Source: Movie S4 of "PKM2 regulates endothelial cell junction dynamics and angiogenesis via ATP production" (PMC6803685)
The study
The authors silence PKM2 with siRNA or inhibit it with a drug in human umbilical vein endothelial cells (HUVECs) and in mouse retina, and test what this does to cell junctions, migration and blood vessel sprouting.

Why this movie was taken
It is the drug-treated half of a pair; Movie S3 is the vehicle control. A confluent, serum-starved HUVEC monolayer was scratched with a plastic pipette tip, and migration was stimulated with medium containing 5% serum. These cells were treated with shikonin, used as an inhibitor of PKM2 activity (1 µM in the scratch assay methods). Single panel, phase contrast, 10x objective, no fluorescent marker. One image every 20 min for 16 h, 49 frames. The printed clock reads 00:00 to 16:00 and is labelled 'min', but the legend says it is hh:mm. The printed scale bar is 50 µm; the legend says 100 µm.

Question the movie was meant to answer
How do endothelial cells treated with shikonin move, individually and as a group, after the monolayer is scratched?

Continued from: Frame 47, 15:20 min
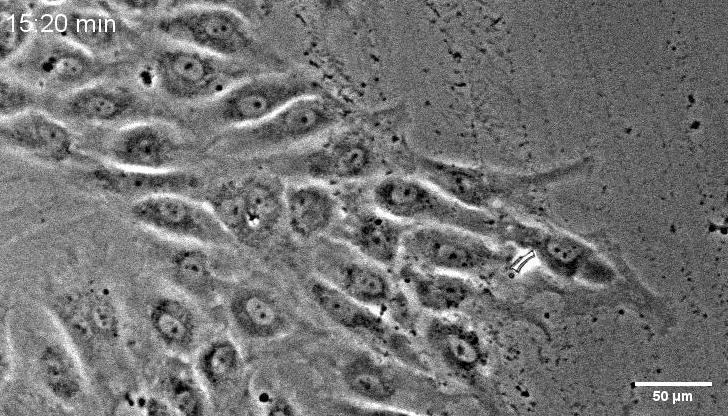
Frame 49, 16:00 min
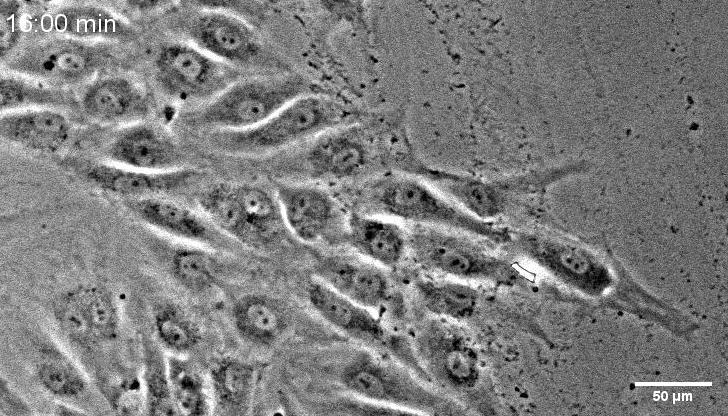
The second leader is protruding again while the cell behind it draws back its forward extension. The leader's process tip gains nearly 20 µm and sharpens into parallel ridges, its nucleus advances about 10 µm, and its body becomes a compact oval. The follower's dark extension still reaches toward the leader's rear at 15:40, thinning as it does; by 16:00 its dark part ends in a beaded tip with a pale space before the leader. Rear contraction or release of a contact would fit, but glare from a rod of debris lies beside that space and a thin strand may remain, so complete separation is not shown.

The dark upper cell's nucleus moves roughly 14 µm, mostly before 15:40, behind a stationary tip, extending its catch-up phase. Near the stacked cells, the fine process fades from view, so that new protrusion was not sustained.

After 16 hours the wound remains open here, and the front is a ragged wedge of unsynchronised cells. Migration and contraction therefore persist under shikonin, with limited, uneven following. Whether the drug slowed or uncoupled the cells requires the vehicle control; PKM2's specific role requires the siRNA experiments.

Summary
The system is a scratched HUVEC sheet repairing itself mainly by single-cell crawling. Known drivers are actin-based protrusion, new adhesions and actomyosin contraction, with junctions passing pull to followers. Until about 01:40, cells re-spread, thickened and reshaped contacts with little advance. Then two cells in line, a compact edge cell and the one behind it, began moving toward the wound. By 06:40 a second leader had emerged, and the first turned to move more along the front.

From then on, cells alternated long, narrow protrusion with body catch-up, out of step with their neighbours. Some cells behind aligned and followed. Others contracted, released processes (11:20–12:20) or lost ground (13:00, 14:20). The second leader's nucleus travelled about 120 µm between 09:00 and 16:00, using the printed scale bar, which gives plausible nuclei; the legend's bar would double this. By 16:00 the front was a ragged wedge, while its upper flank had gained little. Most strong contractions reversed, and no division was seen.

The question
This movie answers the question partly. Individually, shikonin-treated cells can polarise, protrude, contract and crawl, with pauses and independent steering (03:20, 09:00, 12:20). As a group, they advance unevenly: loose files follow leaders, but there is no broad shared lamellipodium or straight advancing front (12:20, 16:00).

Compared with the vehicle movie (S3), local tracking of texture in the sheet gives a slower start here: about 0.8 versus 2.6 µm/h toward the wound over the first 4 h. Over 15 h the averages are alike (about 2 µm/h), as is directional agreement between neighbouring patches. The vehicle wound also stays open, and leading cells there also break away. One field per condition thus suggests delay more than lasting uncoupling and cannot settle either. Phase contrast cannot show junctions. A role for PKM2 needs siRNA or rescue: in bladder cancer cells, 0.5 µM shikonin slowed growth without significantly lowering pyruvate kinase activity [PMC5380992].

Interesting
First, two flattened cells behind the front seem to hold paired nuclei (one visible at 09:00, both at 12:20 and 16:00), while no division was seen. They could reflect earlier failed cytokinesis or fusion, with starvation or shikonin limiting cycling. I am moderately sure they are binucleate, less so of the cause. Membrane and DNA labels, EdU and longer control movies would test it.

Second, in the second leader, process extension and body movement are often out of phase. Front adhesions may have to mature before contraction moves the nucleus. I am fairly confident of the pattern, unsure of the mechanism. Imaging labelled actin and paxillin, with mild myosin inhibition, would test it.

Third, the cell behind the first leader travelled about 15 µm between 01:40 and 02:40, at least as far as the leader, then kept pace until 05:20. Followers may crawl actively rather than being towed. I am confident of the movement, not of the coupling. VE-cadherin imaging with traction maps, or cutting the contact by laser, would test it.

